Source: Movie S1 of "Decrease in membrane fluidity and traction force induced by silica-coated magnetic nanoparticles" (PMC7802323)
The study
The authors treat human embryonic kidney 293 (HEK293) cells with 50 nm silica-coated magnetic nanoparticles containing a rhodamine dye, at 0.1 or 1.0 µg/µL for 12 h, and examine biophysical properties of the cells, including the membrane, forces on the substrate, shape and movement.

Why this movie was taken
It is the untreated control (label: 0 µg/ul MNPs) of a three-movie set; the other two show the two doses. Cells were seeded sparsely on fibronectin-coated elastomeric (PDMS) pillars, far smaller than a cell (900 nm wide, 1.8 µm centre to centre), and filmed on a live-cell movie analyser so that individuals could be tracked. Single grey-scale panel; no fluorescent marker is described for this movie. The printed clock runs from 00:00 to 24:00 (hr:min); 73 frames would mean about 20 min per frame if evenly spaced, although the methods mention 5 min intervals for 6 h. Scale bar 100 µm.

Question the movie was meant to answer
How do individual untreated cells behave and move on the pillars over 24 h, as a baseline for comparison with nanoparticle-treated cells?

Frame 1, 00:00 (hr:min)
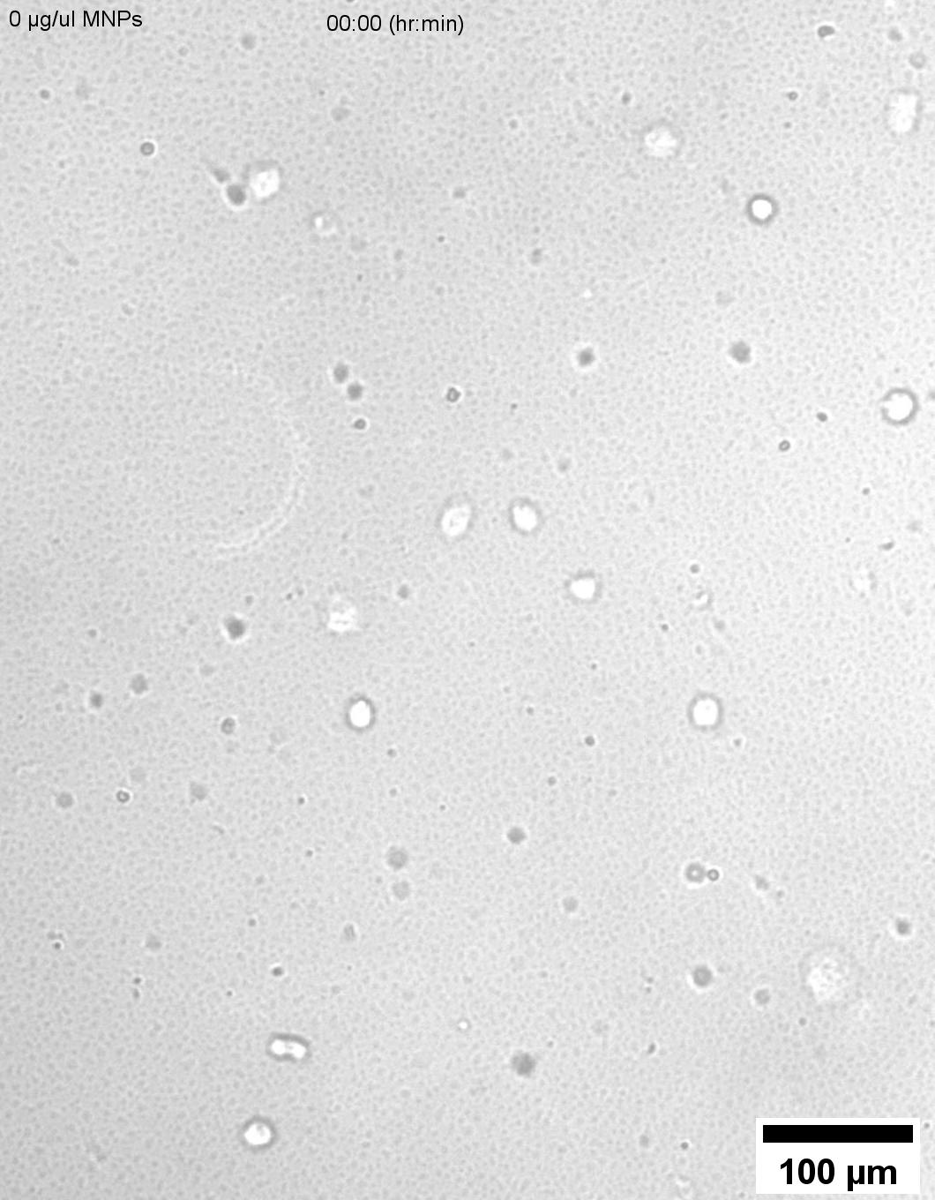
HEK293 cells are adherent, epithelial-like cells that grip fibronectin mainly through integrins such as α5β1. Bound integrins recruit talin and vinculin and couple to actin. Actin polymerisation then pushes the edge outward while myosin II pulls on the adhesions, so a cell can spread, bend the soft pillars and crawl. Here each cell can touch only pillar tops, which limits where adhesions form. Sparse seeding keeps most cells free of neighbours, so this untreated control asks how far single cells spread, move and perhaps divide in 24 h without nanoparticles.

At time zero most of the roughly fourteen cells are still compact, probably because they have only recently settled. They are about 15–20 µm across and strongly refractile with a dark rim, as expected of thick, rounded cells whose cortical tension still outweighs adhesion. A few look further along: one near the scale bar is about 30 µm wide, granular and low in contrast, suggesting a thinner, flattened body. One elongated cell has two bright lobes within a shared outline, either a late division or two cells stuck together; later frames may decide. The smaller dark bodies are probably debris or dead cells. Movement cannot be judged from one frame, and individual pillar deflections are not resolved at this scale.

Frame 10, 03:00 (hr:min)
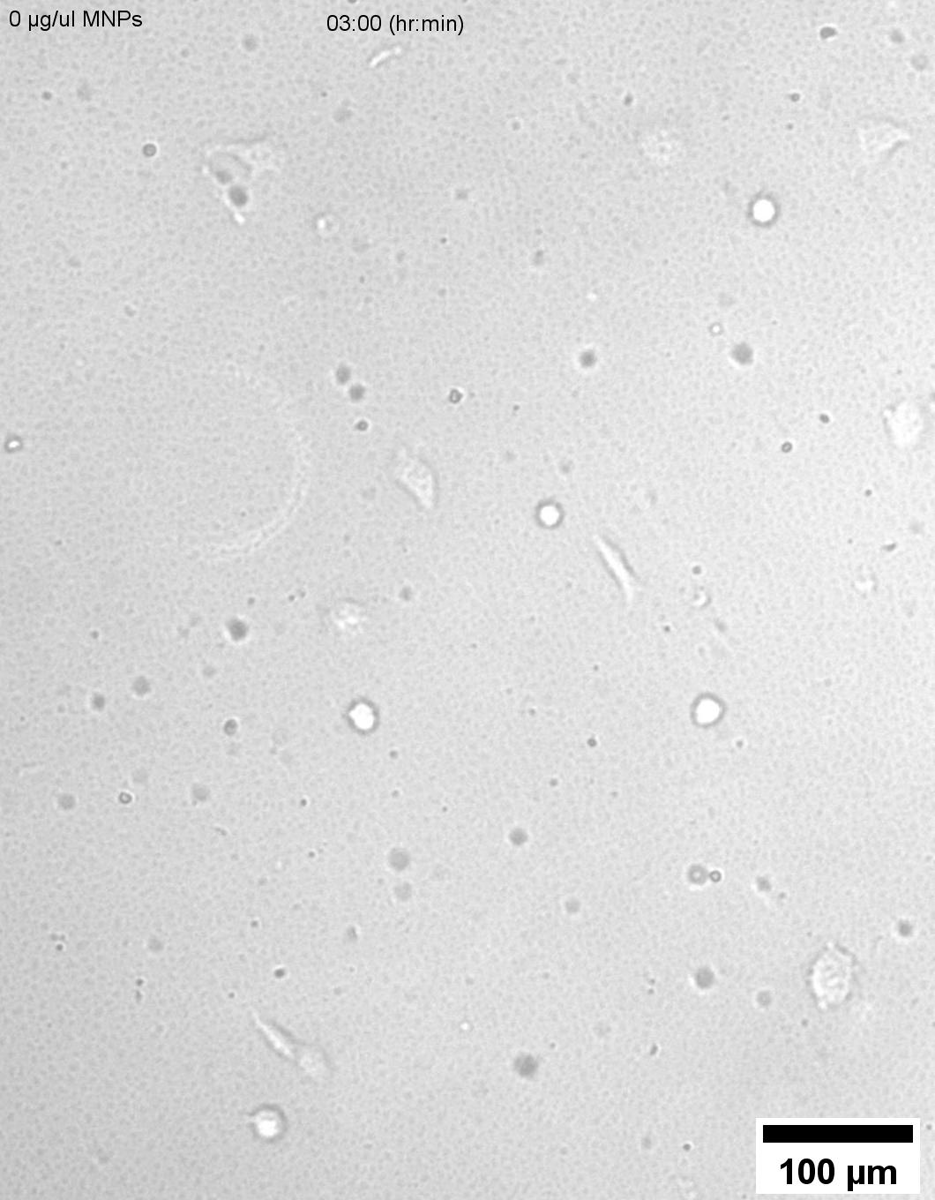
Several cells have switched from rounded to spread and polarised, probably as new integrin adhesions on the pillar tops gave actin something to push and pull against. The timing varies from cell to cell. In the central trio, one cell flattened by 00:40, became angular and shifted its body roughly 35 µm by 03:00. A second drew out into a spindle about 50 µm long. The third stayed round and refractile yet moved about 15 µm, so displacement here does not require spreading; it may be weakly attached. At the right edge, one cell stayed thick until about 02:00 before flattening. Others remain round and almost stationary.

The upper-left cell spread around neighbouring dark bodies, sending a thin arm past them, perhaps using them as extra anchorage. The two-lobed cell has resolved into two elongating, still-touching cells. Late division fits, but so does an adhered pair. The broad cell near the scale bar became more angular without travelling, so a spread cell need not migrate.

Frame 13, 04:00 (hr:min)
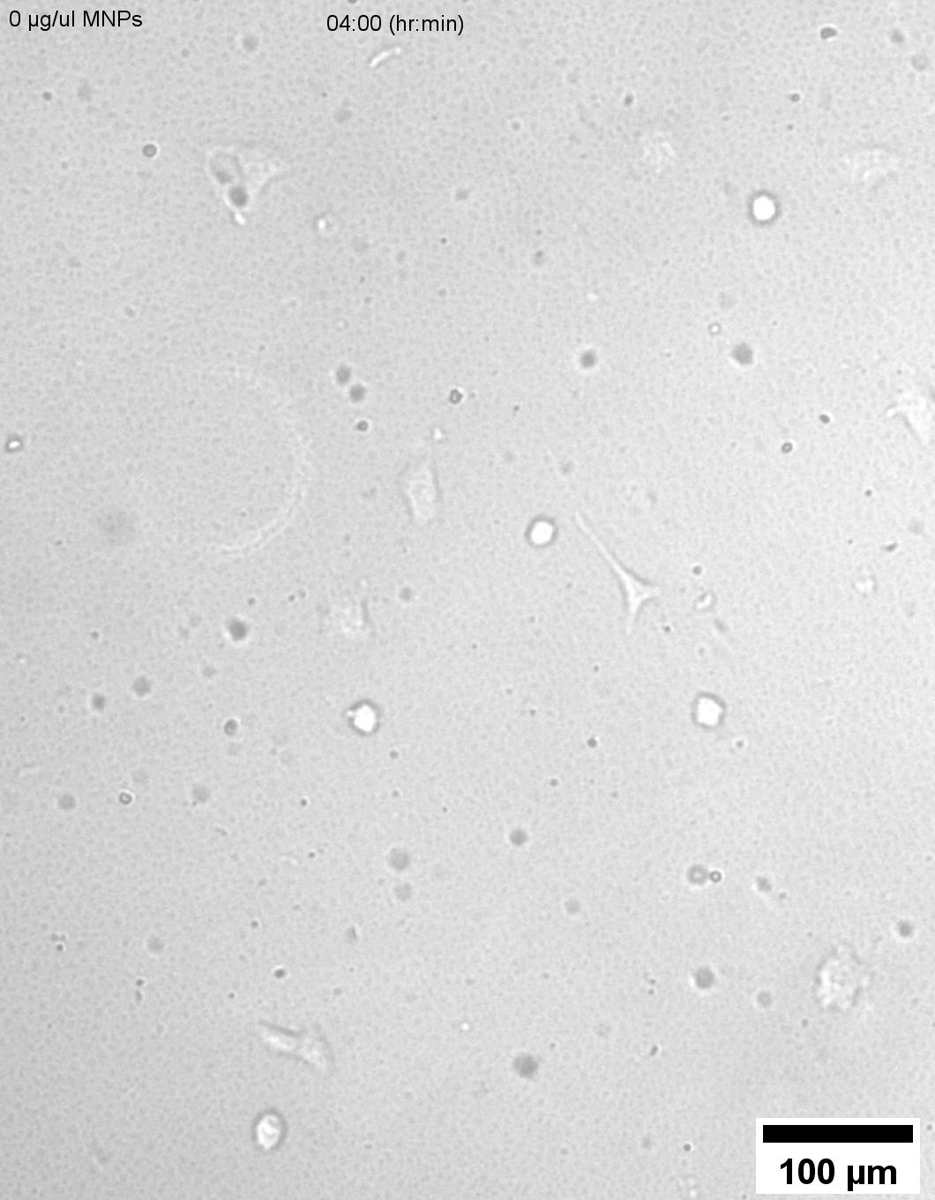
The spread cells are now remodelling and polarising further, while several round cells lag, so their states are diverging. The spindle cell stretches from about 50 to nearly 90 µm. One end forks into two protrusions and its body advances roughly 15 µm that way, yet the opposite process also lengthens outward. Rear drag alone would not move that tip outward, so the cell is probably protruding at both ends, with actin and perhaps microtubules supporting the thin process while adhesions hold it under tension.

The upper-right cell loses its angular outline by 03:20, then widens into a low-contrast crescent about 20 µm from its earlier position. This suggests that it drew in old protrusions before building a broad, thin lamella. The central angular cell narrows and acquires a thin process, while the right-edge cell elongates.

The refractile neighbour of the spindle shifts about 12 µm and becomes slightly angular, possibly early attachment. The lower pair still touches, leaving its origin unresolved, and no new division is evident.

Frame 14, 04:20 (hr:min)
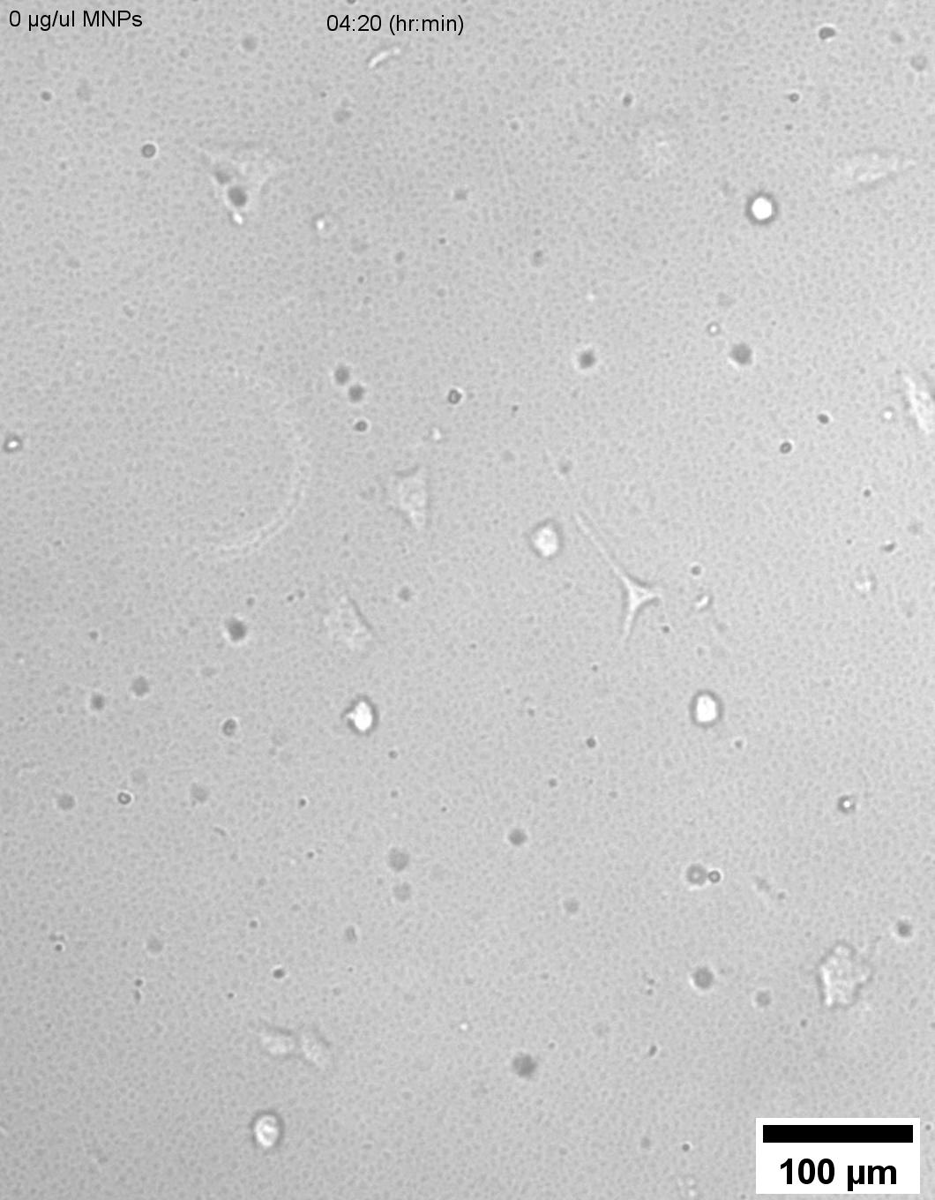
The refractile cell beside the spindle is probably starting to spread: in 20 min it loses most of its intense brightness and becomes greyer and granular, while three other round cells stay bright. The whole field darkens at this step, which reveals some texture inside any bright cell, but this cell changes far more than the others. It moves only about 6 µm, which fits a cell thinning as new adhesions resist cortical tension.

The spindle has slowed. Its body shifts only a few µm, but it keeps both forked protrusions and the lower one lengthens. Its long process has stopped growing, so the cell still spans about 90 µm, and the process looks thinner and beaded. Its tip lies on pillars that the cell body never occupied, so it was extended there rather than left behind as a retraction fibre. It now probably bears tension more than it explores.

The upper-right cell recasts its crescent into a spindle about 55 µm long, and the central angular cell becomes triangular, both with little travel. The lower pair narrows at its junction, perhaps as each cell pulls on its own adhesions.

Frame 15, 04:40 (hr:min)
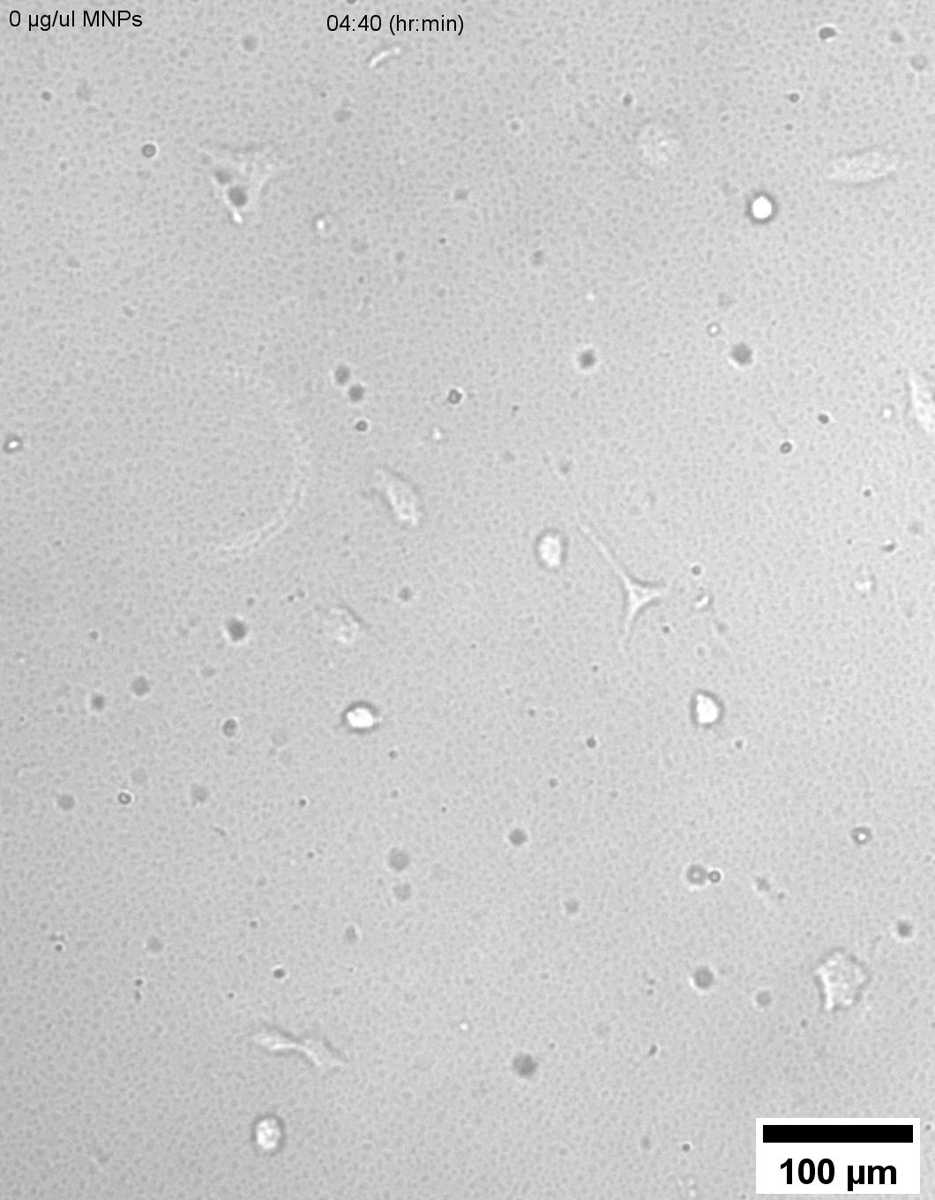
The spread cells are mostly exchanging protrusions rather than travelling, probably because adhesions on one side release while actin builds an edge elsewhere. The central triangular cell shows this best: in 20 min it loses one upper corner and extends from the opposite one, becoming an oblique cell about 45 µm long while its centre shifts less than 10 µm. The upper-right spindle draws in its thin outer tip and becomes a smoother ellipse of about 50 µm, and the cell below the central one also contracts.

The lower pair stretches to about 65 µm, with a thinner junction and a new pointed outer process. Opposed traction between joined cells fits, but a single dumbbell-shaped cell is now also possible.

The spindle's refractile neighbour moves about 8 µm yet remains compact and dark-rimmed, so calling its earlier dimming the start of spreading was premature. Two other bright cells change outline without flattening, perhaps through blebbing or tentative attachment. The spindle holds its position.

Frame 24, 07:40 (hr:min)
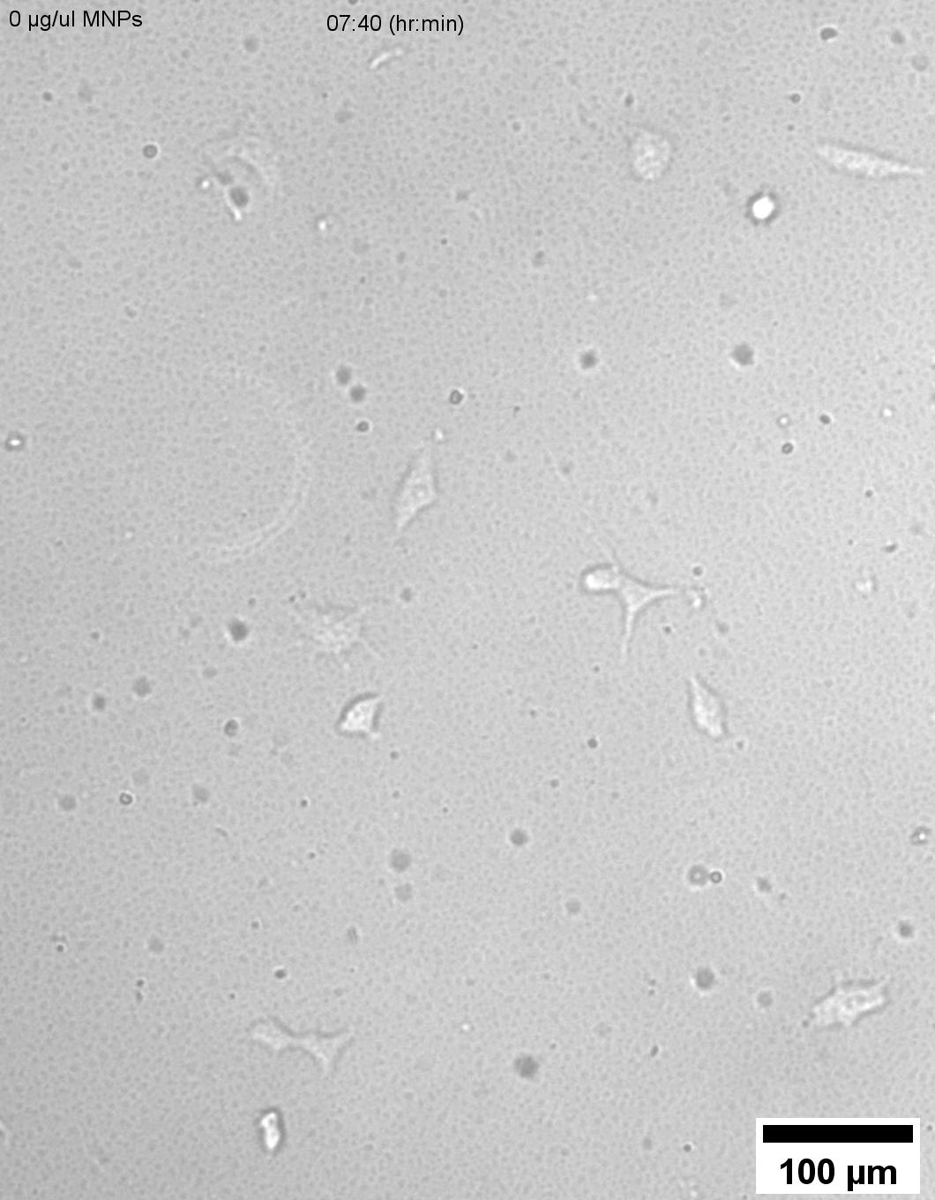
Late attachers are now spreading, so their rounded state was mostly a delay. The bright cells that changed outline at 04:40 first drew back to rounder shapes, suggesting that those early contacts failed to hold. The lowest cell of the left-of-centre column turned angular by 06:20. The cell below the spindle loosened from 06:40 and flattened within an hour into a tapered body about 45 µm long, as expected once enough integrin adhesions resist cortical tension.

The bottom cell did something else. It was a sphere at 06:00, two lobes in one outline at 06:20 and two even, bright, touching bodies at 06:40 and 07:00, then one thick rod by 07:20. This looks like a cleavage furrow, so it was probably dividing without having spread, but the halves never parted. Daughters pressed together and a furrow that regressed would look alike. One upper-right cell remains round.

The spindle's neighbour crawled or was drawn about 30 µm and touched it by 07:20, still compact. The spindle drew back most of its long process but held its place on the other two arms. The upper-right elongated cell stretched to about 70 µm, and the right-edge cell left view. The central cell kept reshaping with only about 15 µm net travel. The 05:40 image repeats 05:20, so that step reports nothing.

The lower pair remains joined by a waist, which does not settle whether it is one cell or two.

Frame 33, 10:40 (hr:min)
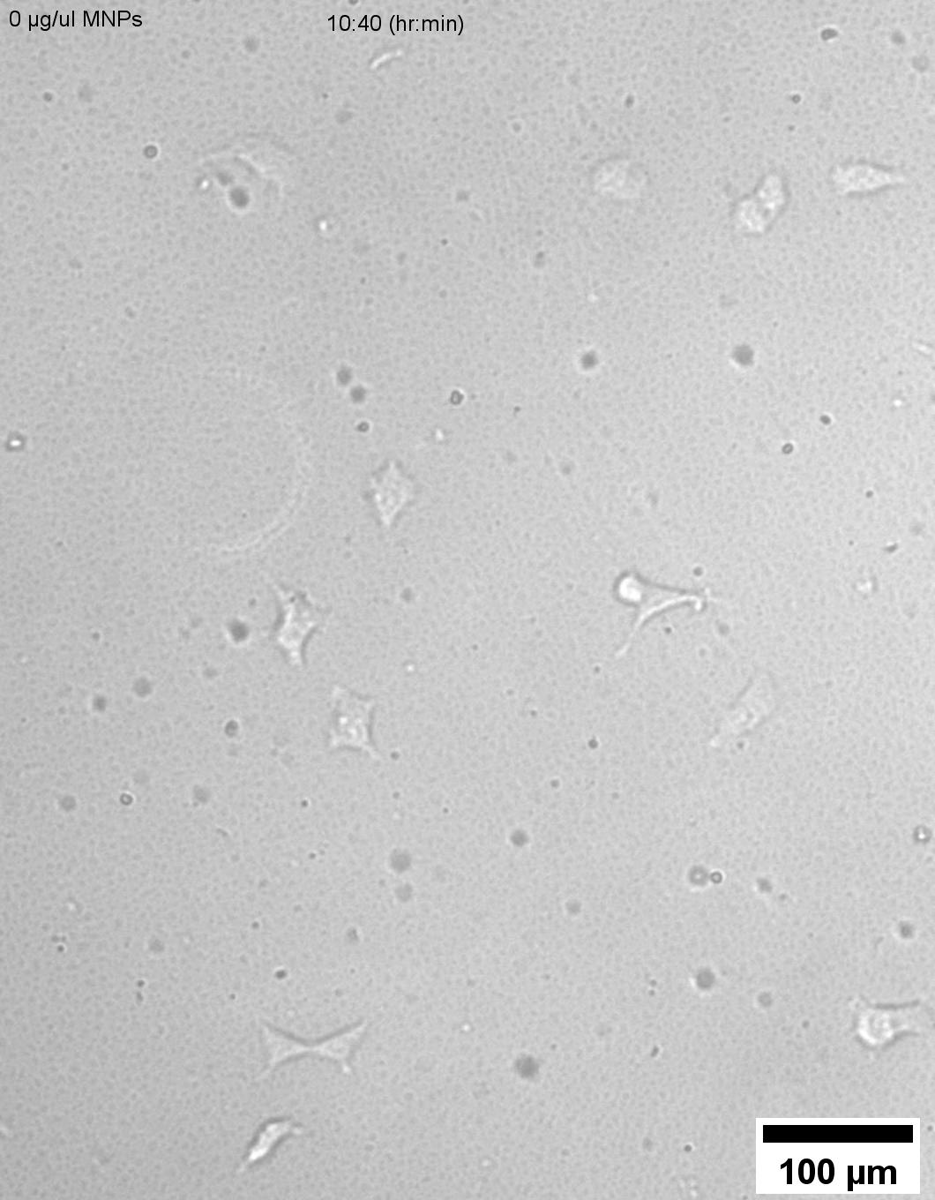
The round upper-right cell has divided, so its rounded state was not just delayed attachment as I had implied. It is one bright body until at least 08:40, two bright touching spheres at 09:20, and two greyer, flattening cells still side by side by 10:40. This fits cytokinesis followed by loss of mitotic cortical tension, letting the daughters rebuild adhesions within about an hour. When it entered mitosis is unclear because it was already round.

The spindle's neighbour merged visually with it by 08:40, forming a smooth three-cornered body, then a bright ball reappeared at that junction by 10:40. Cell overlap followed by local rounding is likelier than fusion, but the boundary is unresolved. The spindle's upper process has withdrawn, while its other two arms persist.

Elsewhere, cells mostly reshape and travel about 15–30 µm in three hours; the broad cell near the scale bar now moves too. The lower pair forms a bow tie with a thin waist, consistent with opposed traction, leaving one cell or two undecided.

